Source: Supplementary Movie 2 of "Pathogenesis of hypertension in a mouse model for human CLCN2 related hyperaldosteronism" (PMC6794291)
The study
Mutations in CLCN2, the gene for the chloride channel ClC-2, are found in patients with primary aldosteronism (excess aldosterone from the adrenal cortex). The authors made knock-in mice with the "op" (open) allele, which lacks eight N-terminal residues of ClC-2, a deletion known from earlier work to open the channel. They study the zona glomerulosa cells, which make aldosterone.

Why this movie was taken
It shows cells of a homozygous mutant (label "Clcn2 op/op") under basal conditions, with no angiotensin II; a companion movie shows wild type. A living adrenal slice (250 µm thick; male mice, 8-15 weeks) is loaded with the calcium dye Fura-2 AM and excited alternately at 340 and 380 nm. Colour gives the 340/380 ratio, in arbitrary units: blue low, red high (bar 0.40 to 1.60). Single panel, ×40 objective, one image per second, two minutes of real time played six times faster; no clock or scale bar.

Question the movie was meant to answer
What is the level of intracellular calcium in unstimulated mutant zona glomerulosa cells, and does it change over time?

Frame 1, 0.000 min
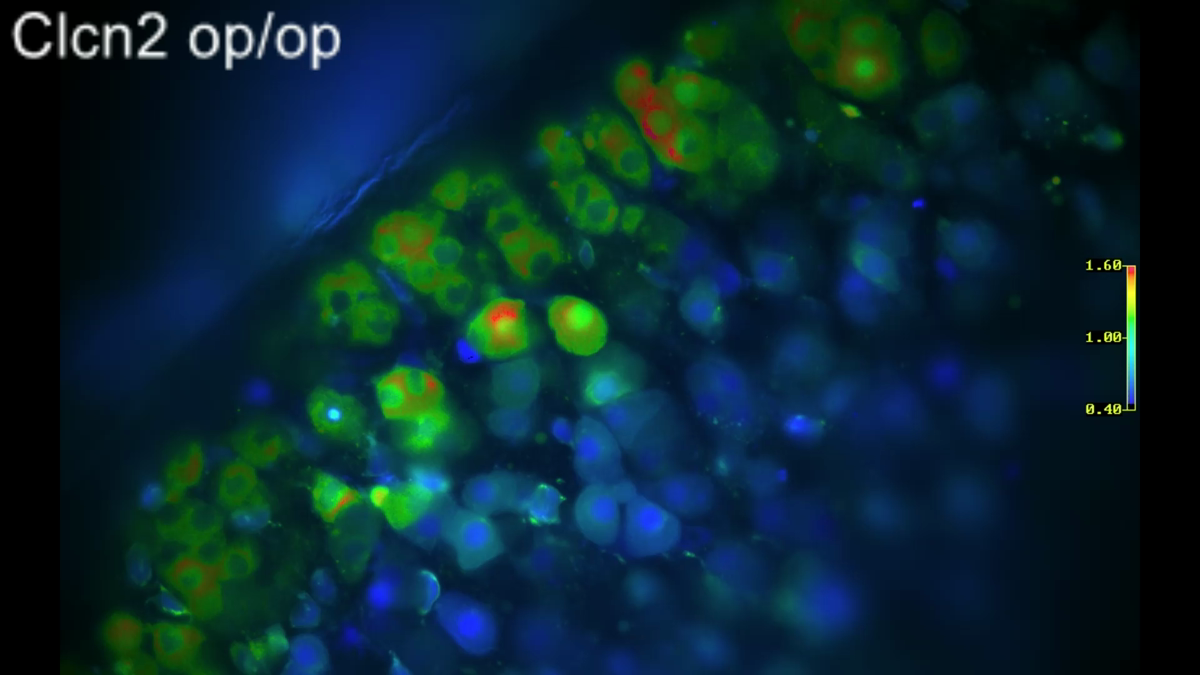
This is the outer cortex of a living adrenal gland. Under the capsule, zona glomerulosa cells sit in compact clusters (rosettes) and make aldosterone; the larger, more separate cells deeper in are probably zona fasciculata, which makes glucocorticoid. Other work shows that potassium channels hold glomerulosa cells at a very negative voltage. Angiotensin II or raised potassium depolarises them, voltage-gated calcium channels open, and calcium drives aldosterone synthesis, partly by inducing aldosterone synthase. These cells keep internal chloride fairly high, so an open ClC-2 should let chloride leave and depolarise the membrane without a hormone. The recording asks whether mutant cells therefore hold, or repeatedly reach, high calcium at rest.

With no angiotensin II, the subcapsular clusters already have high Fura-2 ratios, mostly above the middle of the scale and near its top in a few cells, while most deeper cells sit near the bottom. Neighbours within a cluster differ, so calcium is not uniform; they may be at different phases of activity, but one frame cannot separate a spike from a steady elevation. Nuclei often differ from their cytoplasm, which may partly reflect dye compartmentalisation or autofluorescence. Such effects could also contribute to the contrast between zones, and attributing the high level to the mutation needs the wild-type movie.

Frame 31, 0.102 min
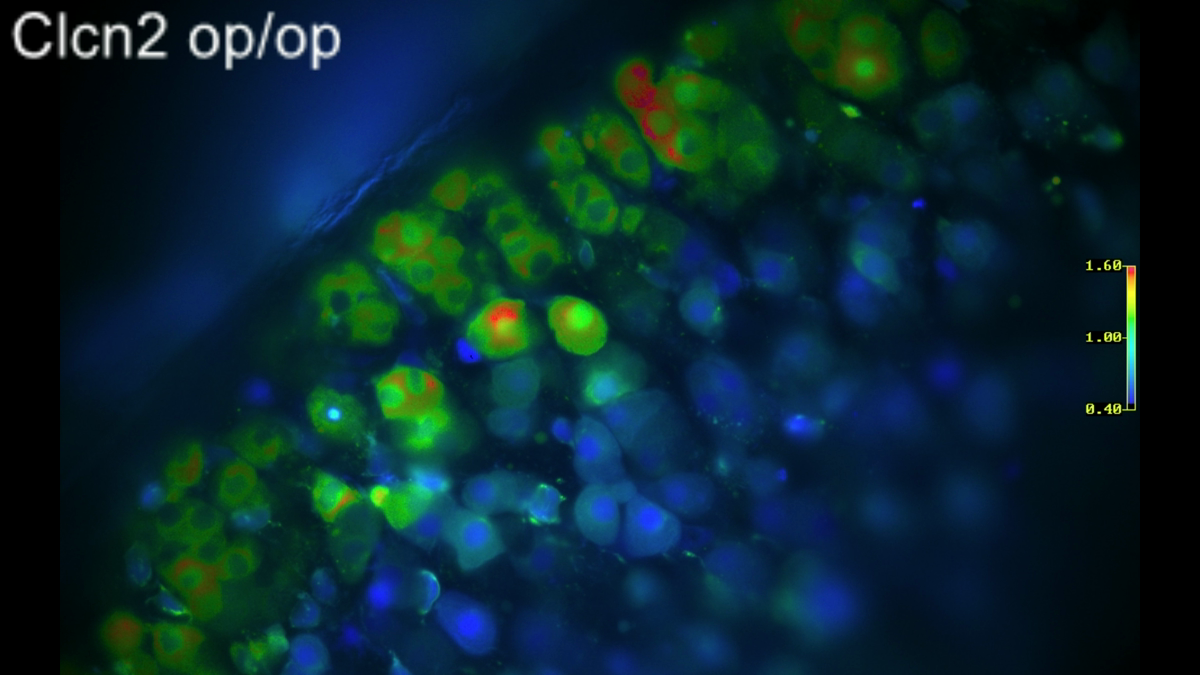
One cell just inside the subcapsular clusters fires a brief calcium spike on top of an already high baseline. Its ratio jumps within about one second, at 0.064 min, beyond the top of the scale, so its peak cannot be judged. It is lower a second later and near its starting level by 0.102 min. So fast a rise fits a short opening of voltage-gated calcium channels, probably during a depolarisation favoured by chloride leaving through open ClC-2; pumps and exchangers would then clear the calcium. In wild-type rosettes, spikes evoked by angiotensin II need T-type channels and survive emptying of the stores (PMC7125102), which favours entry, but voltage is not measured here.

The next cell along stays steady, so this is neither a slice-wide signal nor a lamp or focus change. Within the clusters, many glomerulosa cells also spike, each at its own moment. Their rises are smaller, about 0.1 ratio units, but that is many times the steady neighbour's variation, so they are real calcium events. Elevated calcium here therefore includes sustained levels and brief spikes that are not in step. The deeper cells stay low.

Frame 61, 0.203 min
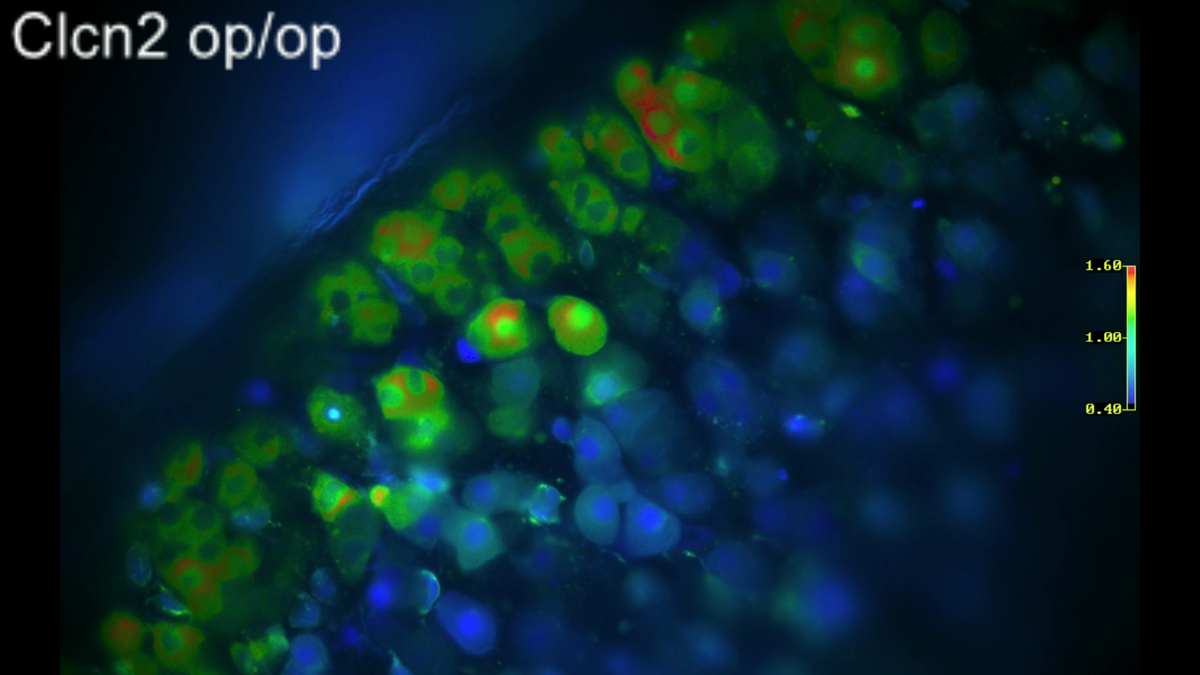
The spiking cell just inside the clusters fires again, so its activity is repetitive. Its ratio is back near baseline by 0.136 min, exceeds the scale again at 0.149 min, about five seconds after the first spike, and falls over the next two to three seconds. Fast rise and slower decline fit a burst of calcium entry followed by clearance. Recurrence without added hormone suggests a membrane that returns to threshold by itself, probably because chloride efflux through open ClC-2 keeps it depolarised. Two spikes do not establish a rhythm, and its neighbour stays steady.

The subcapsular clusters are repeating too. In one rosette, the upper cell rises at 0.169 and again at 0.203 min, its nucleus nearly merging with the cytoplasm; calcium probably reaches the nucleus through its pores. Lower members of the same rosette fire less often, each on its own schedule.

One deeper cell below the spiking cell now produces a large rise. Its ratio starts to creep up near 0.16 min and climbs from about 0.65 to above 1.0 by 0.203, over two to three seconds. That is several times the swing of a rosette cell, from a much lower baseline, so the low zone can generate calcium signals too. Its slower climb suggests a different trigger, perhaps store release.

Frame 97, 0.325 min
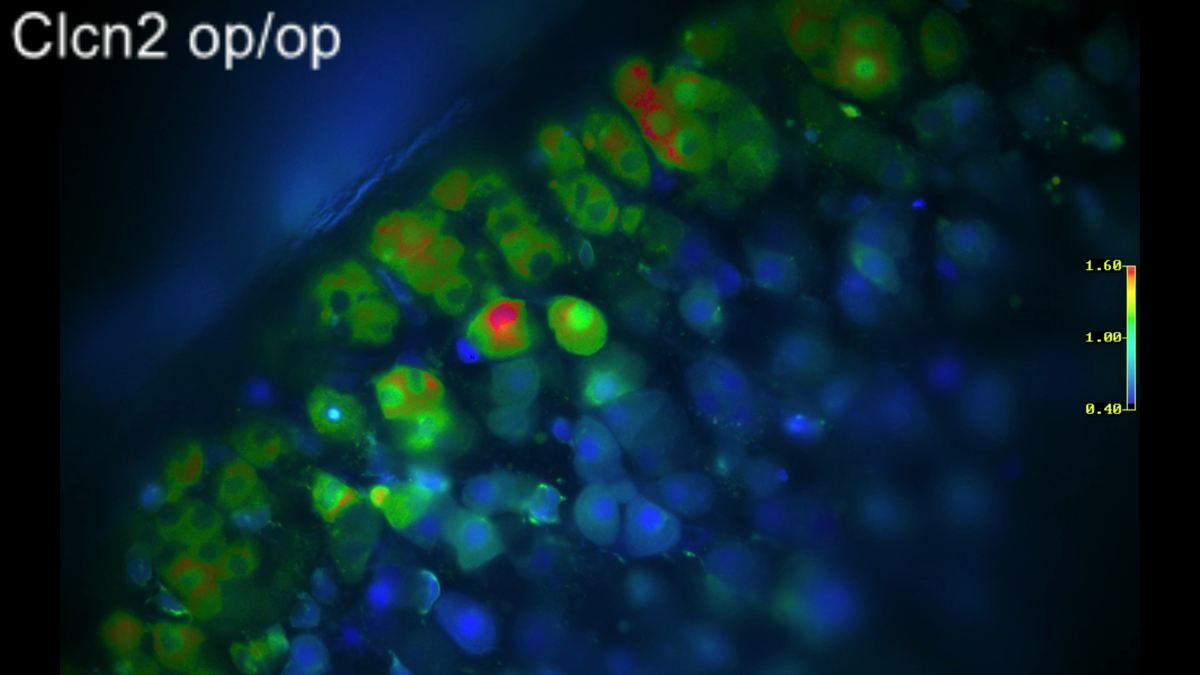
The spiking cell just inside the clusters now behaves like an oscillator. It exceeds the scale again at 0.234 and 0.319 min, making four spikes about five seconds apart. After the third, calcium falls partway within a second and is near baseline by 0.285 min, then stays there until the next abrupt rise. That pattern fits a membrane that recovers, then drifts back to the threshold for voltage-gated calcium entry, with open ClC-2 probably supplying depolarising current. Store-driven cycling could look similar. Its neighbour still does not spike.

Rosette cells also keep firing. At 0.325 min, adjoining cells in one rosette are up together and their nuclei almost merge with the cytoplasm. Each of them fires every few seconds, so some overlap is expected by chance and does not show coupling; most of their other rises fall at different moments. The same holds for a small subcapsular cell that happens to be raised with the oscillator.

The deeper cell stays near its peak for about two seconds, then declines over about five, to about 0.75 by 0.30 min, still above its starting level. This event lasts several times longer than the oscillator's spikes, so entry or release continues longer, or clearance is slower, in this cell.

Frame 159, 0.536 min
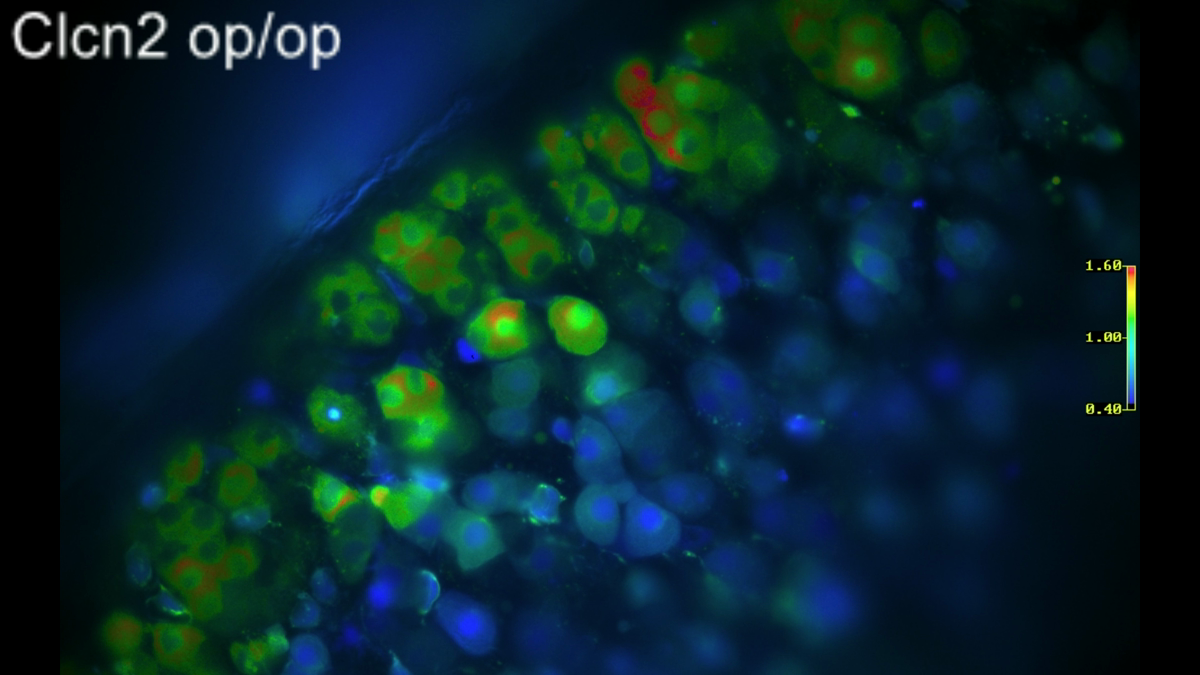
The oscillating cell just inside the clusters keeps firing without added hormone, so its spikes are sustained activity rather than an opening burst. It exceeds the scale again at 0.386 min, about four seconds after the previous spike, approaches its high baseline by 0.464, fires at 0.468 and has recovered by 0.536. Repeated recovery suggests that clearance keeps pace with calcium entry, while open ClC-2 probably keeps returning the membrane to threshold. Its neighbour stays steady.

The rosette cells that rose together at 0.325 min have fallen by 0.359, their nuclei distinct again. At 0.536 min some lower members of that rosette rise while the upper cell does not, so any coupling does not recruit every cell each time. A small subcapsular cell nearby is raised at 0.325, 0.397 and 0.502 min and lower between; it fires about every three seconds, a different pace from the oscillator's.

The deeper cell that rose at 0.203 makes a second, smaller rise near 0.41 min, to about 0.8, before settling to its low baseline by about 0.5. Another deeper cell beside the clusters drifts up slightly. The rest of that zone stays low.

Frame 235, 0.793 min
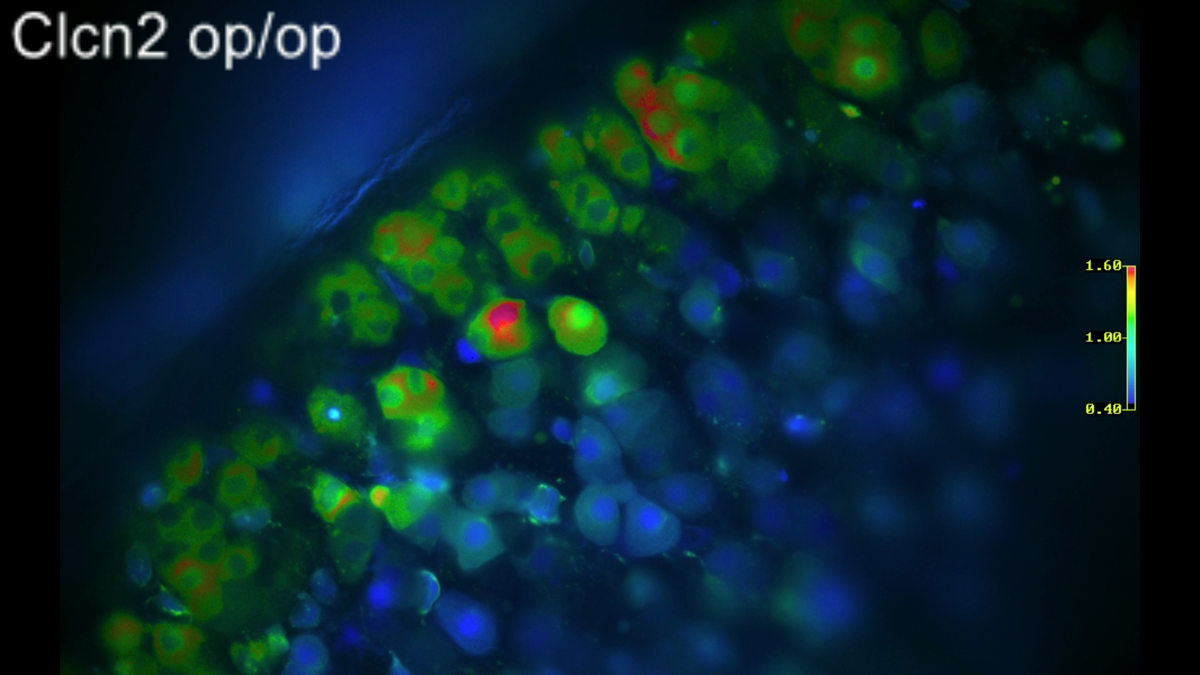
The oscillating cell just inside the clusters has sped up without any hormone, about 48 seconds into the recording. It fires at 0.553, 0.603, 0.671, 0.722 and 0.790 min, so its spikes now come three to four seconds apart instead of five. Each is a separate event: calcium falls back most or all of the way to the high baseline before the next, so the cell has not settled into a fixed plateau. A shorter pause suggests that the membrane returns to threshold sooner, probably because it sits slightly more depolarised with ClC-2 open, although the channel's share is not measured. Its neighbour remains steady.

In the rosette where lower members rose at 0.536 min, the upper cell is raised at 0.793 while the lower ones are down. Its members can therefore fire separately, which weakens the case for tight coupling and favours triggering within each cell, probably aided by its own open ClC-2. The deeper cells are low for now.

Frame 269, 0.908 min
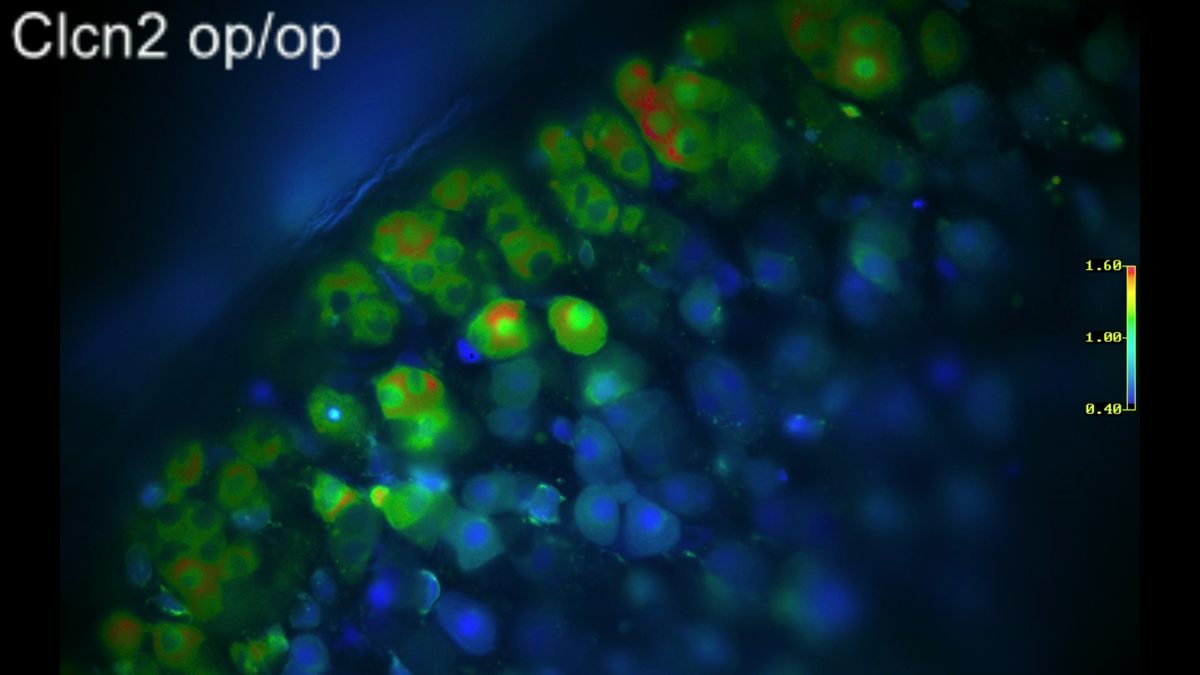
The oscillating cell just inside the clusters fires again before it has fully cleared its last spike. From above the scale at 0.793 min its calcium falls over about two seconds, then jumps above the scale again within one second at 0.837 and declines gradually to near its high baseline by 0.908. The gap, just under three seconds, continues the faster pace of the past 15 seconds. The membrane is probably returning to threshold sooner because current through open ClC-2 leaves it near the firing voltage; variable store release could do the same. Its neighbour stays steady.

In the rosette followed earlier, the raised upper cell has dropped by 0.831 min, and lower members rise around 0.871 and fade by 0.908. Firing among glomerulosa cells thus remains mostly asynchronous.

The low zone is not silent. A deeper cell beside the inner edge of the clusters climbs from about 0.65 to nearly 1.0 between roughly 0.80 and 0.90 min. This rise takes about six seconds, far slower than any glomerulosa spike, which suggests sustained entry or store release rather than a single brief channel opening.

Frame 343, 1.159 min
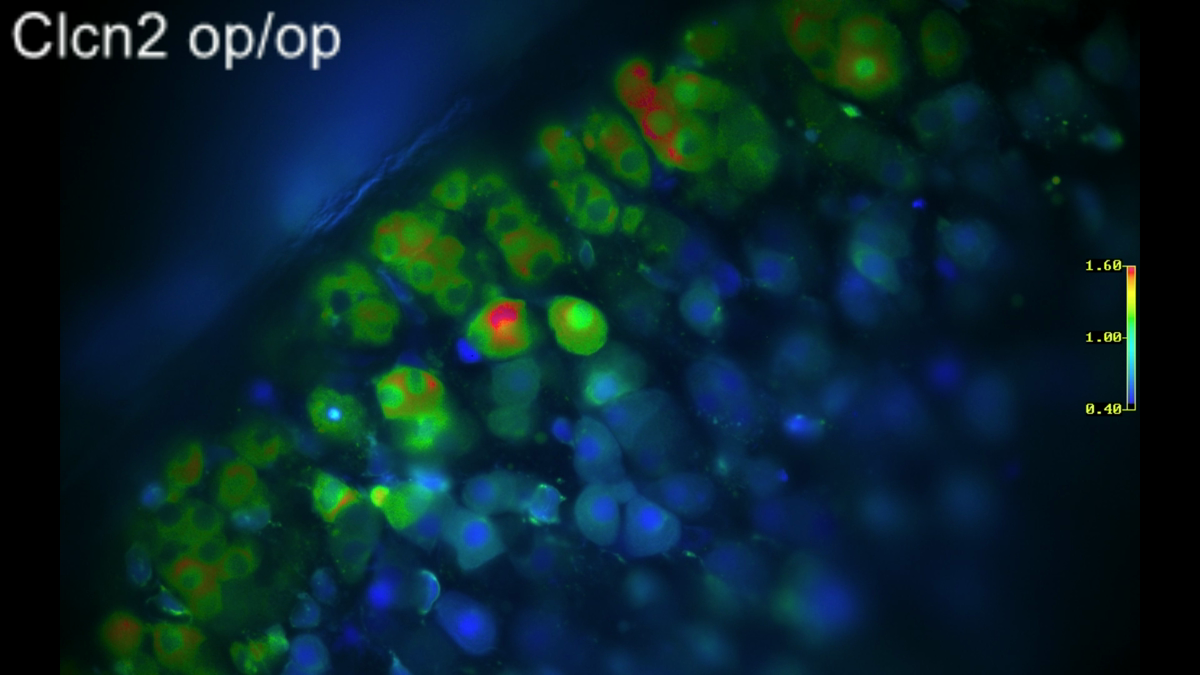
The oscillating cell just inside the clusters slows down but does not stop. It fires at 0.922, 1.024 and 1.159 min, so its pauses lengthen from about three to five, six and then eight seconds, and the baseline before the last spike is slightly lower than before. A membrane resting a little further from threshold would explain both, perhaps through calcium-activated potassium channels after the fast run, though voltage is not measured. Its neighbour remains steady.

Other glomerulosa cells keep their own pace. Lower members of the rosette rise at 0.993 and 1.159 min, at different times from each other. In a flanking cluster, one cell fires for the last time near 1.07 min and then falls quiet; the change is clearest in its nucleus, whose ratio had been swinging between about 0.8 and 1.05 and drops to a steady 0.75 or less. Spontaneous firing can therefore switch off in a single mutant cell.

Three deeper cells are active. The one beside the clusters falls back by about 1.0 min, another well inside the low zone jumps from about 0.65 to 1.1 between 0.89 and 0.95 and decays by about 1.06, and the cell below the oscillator rises again to about 1.0 by 1.14. Each has its own timing, so no wave crosses the zone.

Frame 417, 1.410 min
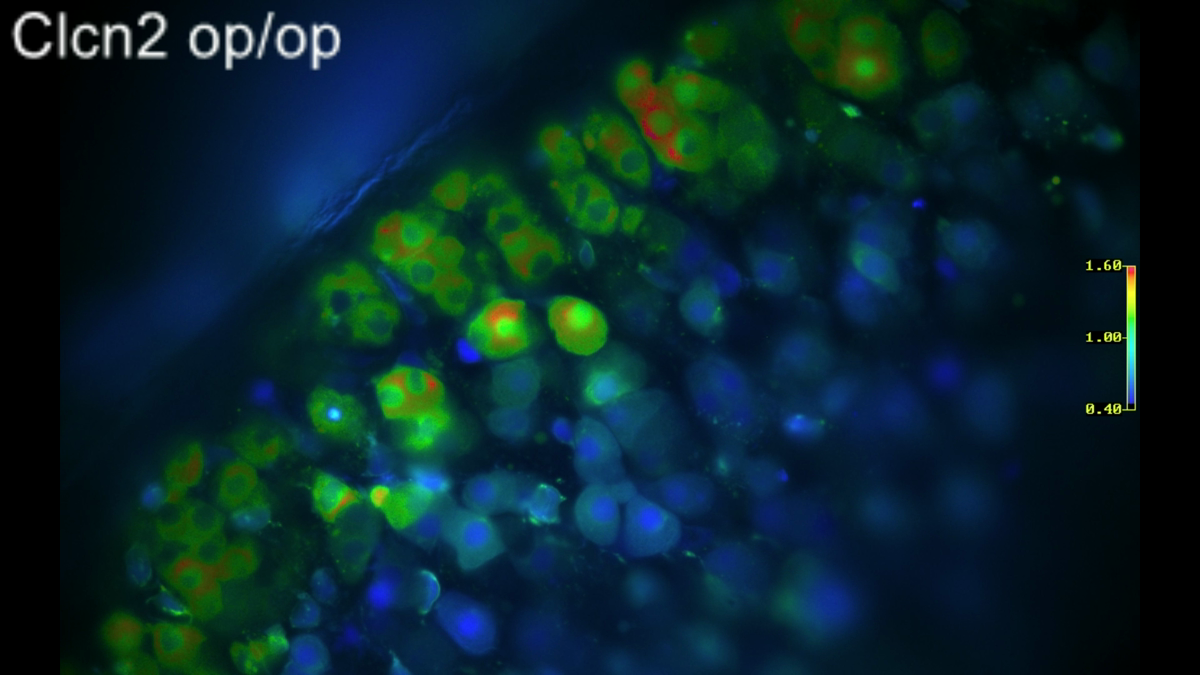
The oscillating cell just inside the clusters begins to pick up pace again at 85 seconds, without hormone. It clears the spike seen at 1.159 min to near its high baseline by 1.244, fires at 1.275, falls by 1.325, fires at 1.359 and is down at 1.410. The gaps shorten from about eight seconds to seven and then five, so the slowing was temporary. Its drive wanders over tens of seconds, as expected if a small change in net current, part of it probably carried by open ClC-2, sets how soon the membrane reaches threshold. Its neighbour does not spike.

In the rosette followed earlier, two adjoining lower cells take turns: one is up at 1.369 min and down at 1.410, the other down at 1.369 and up at 1.410. Contact alone therefore does not make them fire together. A cell in the far subcapsular cluster is high at 1.159 and 1.369 but not in step with the oscillator throughout, so a shared pacemaker remains unsupported. The cell in the flanking cluster that stopped near 1.07 min stays quiet.

The deeper cell below the oscillator falls from about 1.0 to 0.75 within about five seconds and reaches its low baseline only near 1.37 min, a slow recovery like its first.

